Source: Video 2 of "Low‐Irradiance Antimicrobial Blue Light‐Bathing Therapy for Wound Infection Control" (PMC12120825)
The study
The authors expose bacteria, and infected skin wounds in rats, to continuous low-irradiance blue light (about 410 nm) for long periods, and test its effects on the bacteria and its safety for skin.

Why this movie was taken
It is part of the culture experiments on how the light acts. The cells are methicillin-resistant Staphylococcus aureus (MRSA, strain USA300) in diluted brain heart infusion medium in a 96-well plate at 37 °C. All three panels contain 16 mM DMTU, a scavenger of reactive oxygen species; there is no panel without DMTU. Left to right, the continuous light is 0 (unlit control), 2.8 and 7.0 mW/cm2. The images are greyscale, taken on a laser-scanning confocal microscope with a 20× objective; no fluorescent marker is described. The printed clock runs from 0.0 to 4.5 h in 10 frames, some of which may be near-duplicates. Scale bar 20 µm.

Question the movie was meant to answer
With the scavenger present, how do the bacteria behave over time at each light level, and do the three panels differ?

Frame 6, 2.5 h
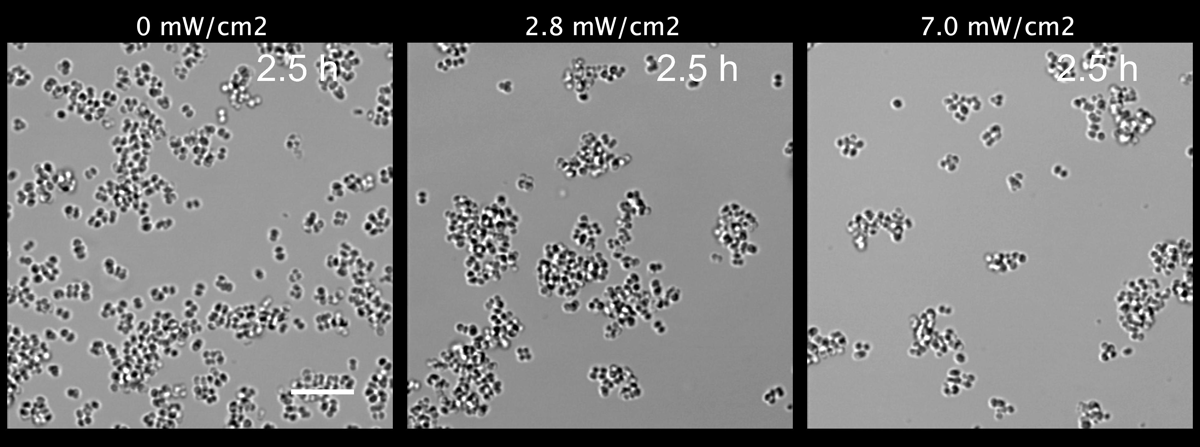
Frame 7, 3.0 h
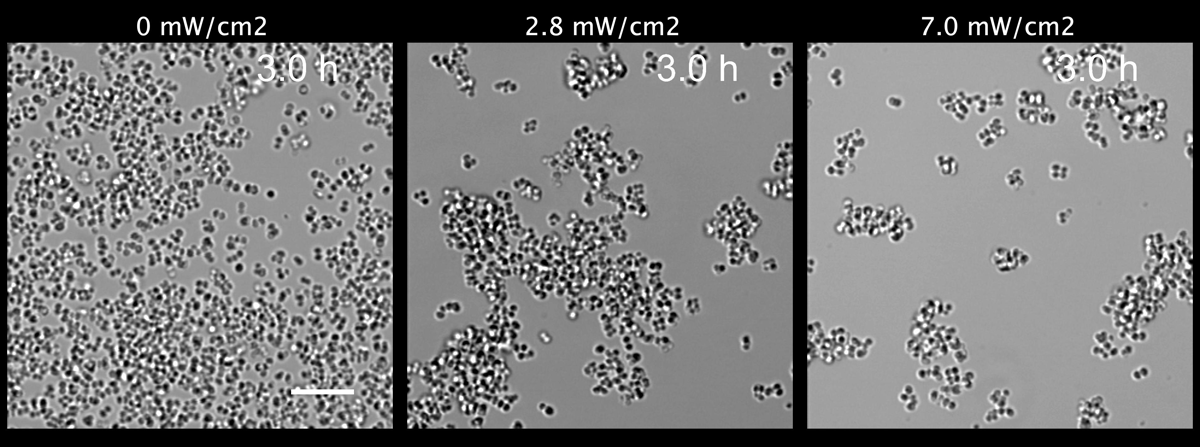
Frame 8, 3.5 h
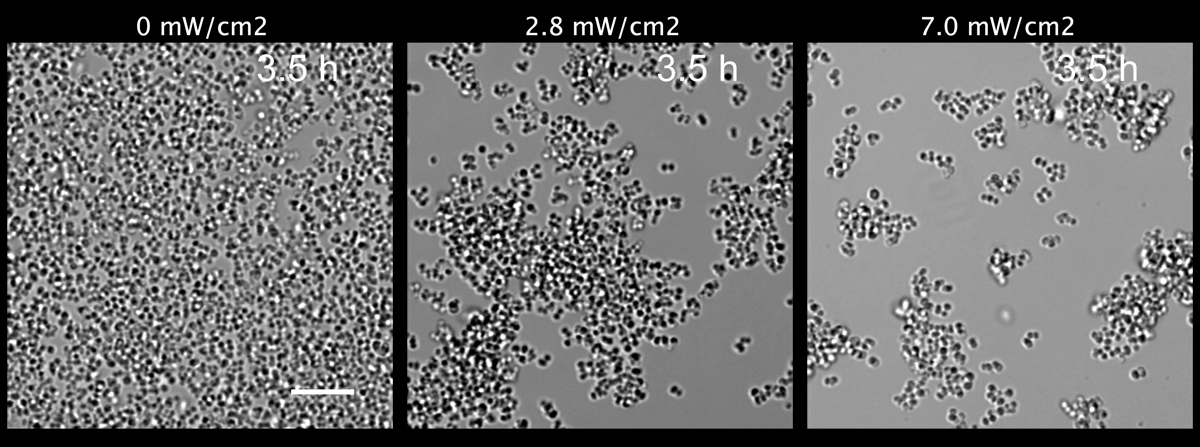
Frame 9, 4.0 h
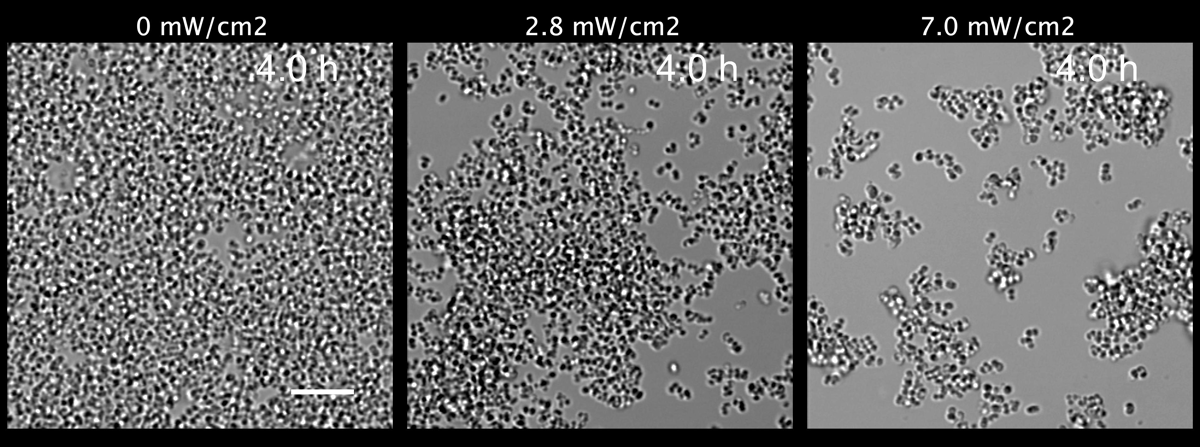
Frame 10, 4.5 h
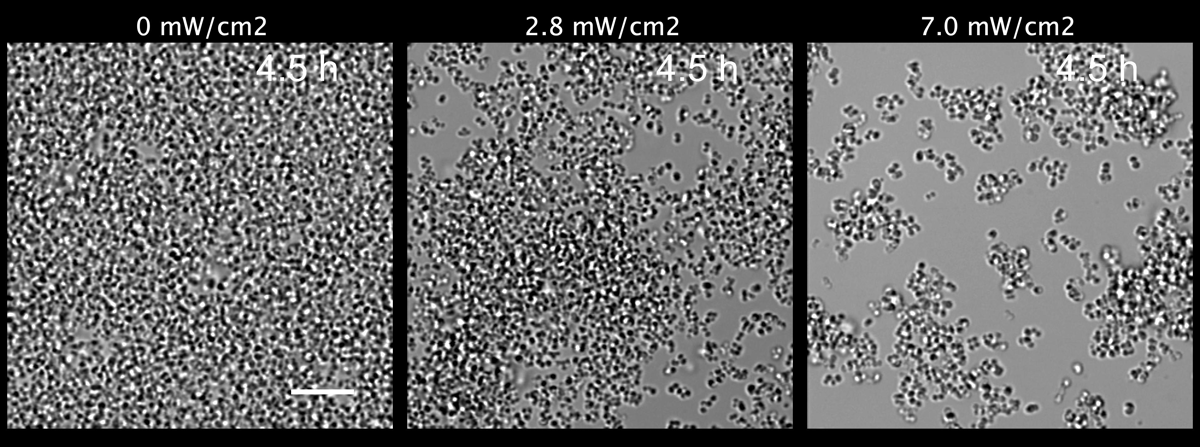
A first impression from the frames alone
Staphylococci switch from compact families to a dispersed sheet, and the switch comes later under light. Seen: unlit families at 2.5 h give way by 3.0 h to an almost evenly spread layer of separate pairs and quartets. The 2.8 families stay as fused clumps until about 3.5 h, then spread into a similar loose sheet at 4.0-4.5 h. At 7.0 most families are still discrete at 4.5 h, although the lower one has begun to flatten and loosen. Because all three move in the same direction at different times, the difference may be a delayed transition and not a fixed cohesion trait. Established: in S. aureus, wall hydrolases separate daughters, and agr-controlled surfactant peptides and enzymes can disperse clusters at high density. Inference: dispersal may follow population density (a quorum-like trigger), so light could delay it simply by slowing growth. Alternatively, light may act directly on separation. Settling of planktonic cells or a disturbance of the well could also produce the sudden unlit change.

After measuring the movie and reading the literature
Bacterial clumps fill gaps rather than suddenly scatter
In time-lapse movies of staphylococci, the even carpet seen in the 5 of 10 fields that grew past half cover came from gradual filling between clumps, and one lit field probably lagged largely because it started with fewer cells.

What cannot be tested comes first: with 15-30 min frames, one focal plane and one field per condition, no cell can be followed from a family to its new place, and no mutant or spent-medium test exists. The mechanism stays open.

The appearance is real. In the DMTU movie the unlit field becomes evenly covered by 3.0 h and the 2.8 mW/cm2 field by 4.0 h; the 7.0 field has not by 4.5 h. Across three movies all 5 fields that passed half cover did this, and none of the 5 that stayed below did.

A sudden break-up is not seen. During 10 intervals of sheet formation, family cores lost 11% or less of their detected cells in 9, and 16% in one; in 20 earlier intervals, 10 lost 15-29%. Spacing between neighbours widened in neither claimed transition. The lower family at 7.0 grew wider but slightly denser between 4.0 and 4.5 h, not looser. Some finer intervals show larger core losses, including in Movie 1 at 1.4, and newcomers could hide departures, so gradual loosening is not excluded.

Cells do scatter: growth in place without scatter failed all 21 comparisons, in lit and unlit fields, including before the supposed switch. The likeliest account is that dividing cells continually shed small groups nearby, with some settling from the liquid. Far arrivals rise with growth in the unlit and 2.8 fields, but 5 also appear in arrested katA cells, so their source is unresolved.

The timing is mostly ordinary. The 2.8 field began with 29 detected cells against 52 unlit. Scaling for starting number removes its delay to 500 cells (2.42 h unlit; 2.83 h raw; 2.26-2.42 h scaled), although 2.8 growth relative to 0.5 h is later slower (13.6-fold against 18.3-fold at 3.0 h). At 7.0 scaling leaves 0.5-0.7 h of delay, so slower growth is needed.

Neither a fixed-density trigger nor a light effect on cohesion is established. The transition falls at covers from about 0.3 to 0.7. Lit fields look clumpier in 4 of 4 raw comparisons, in 0 of 4 under one founder correction and 2 of 4 under another.

The source paper plots normalised growth (Fig. 1h) and says 0 and 2.8 barely differ; section 2.2 and the captions do not discuss arrangement. Separation of S. aureus into small clusters during exponential growth is published (PMC3409170). What remains is a modest caution: match starting numbers before comparing clumping.

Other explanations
1) Settling of bulk-grown cells as the main source (about 18%). FOR: objects appear over 8 um from any older cell, at a rate per empty area rising with growth in the unlit and 2.8 fields; blurred floating cells are visible. AGAINST: a 30% uniform-arrival model still leaves patchiness 3.8 against 1.49 seen. Counts are small, 0-6 per interval. The arrest control is mixed: Movie 1 7.0 has 2 objects in 10 intervals, but katA 7.0 has 5 in 8, so not all arrivals require growth.

2) Direct light effect on cell separation (about 8%). FOR: at cover 0.4, raw patchiness is higher in 4 of 4 lit-unlit comparisons. The founder correction is formula-dependent: dividing patchiness by cells per founder makes the lit field lower or equal in 4 of 4; subtracting random variance first makes it higher in 2 of 4 (main 7.0 by 0.01; katA 1.4 by 0.05). So it is not excluded, and my earlier statement that the difference vanishes was too strong.

3) Density-sensing (agr) trigger (about 7%). AGAINST: the change occurs at covers from about 0.3 to 0.7 and scattering starts earlier. Well-wide density and agr are unmeasured, so it is untested, not disproved.

4) Stage or well disturbance (about 2%). AGAINST: old footprints stay in place and Movie 1 fills over several 15-min frames.

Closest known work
Nearest: PMC3409170 (opened at keyword passages). Wild-type S. aureus in mid-exponential liquid culture is mostly clusters of 4, some 8, whereas atl mutants form clusters of about 23-32. Same: daughters separate into small groups during exponential growth. Different: strain UAMS-1, shaken flasks, no light or DMTU, no family time-lapse. Left as new: only the spatial time course in these particular lit and unlit wells.
PMC6960292 (opened at keyword passages): flow-cell S. aureus forms a mat, then an agr-independent, nuclease-dependent exodus. Different: net detachment under flow; no net loss of cover here.
PMC4275032 (opened at keyword passages): review of agr, protease, surfactant and nuclease dispersal; supplies the proposed mechanism, which nothing here tests.
PMC8426923 (opened at keyword passages): S. aureus microcolonies on agarose, immobilised.
PMC11323471 and PMC5056675 (abstracts only): spreading on soft agar, another scale.
No blue-light paper on this arrangement appeared in the searches.

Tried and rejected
Compact growth without scatter: failed in 21 of 21 printed comparisons for number of groups and patchiness. Shedding and uniform-arrival models: uncalibrated, two runs each, none matched everything, so no rate is claimed. First simulation: packed too tightly and its output was cut off; not used. Repeated frames: none, every frame difference is well above zero. Founder correction: depends on formula, so it supports but does not prove equal cohesion. Withdrawn from my first draft: that every growing field becomes a carpet, that the light difference vanishes, and that arrivals require growth.

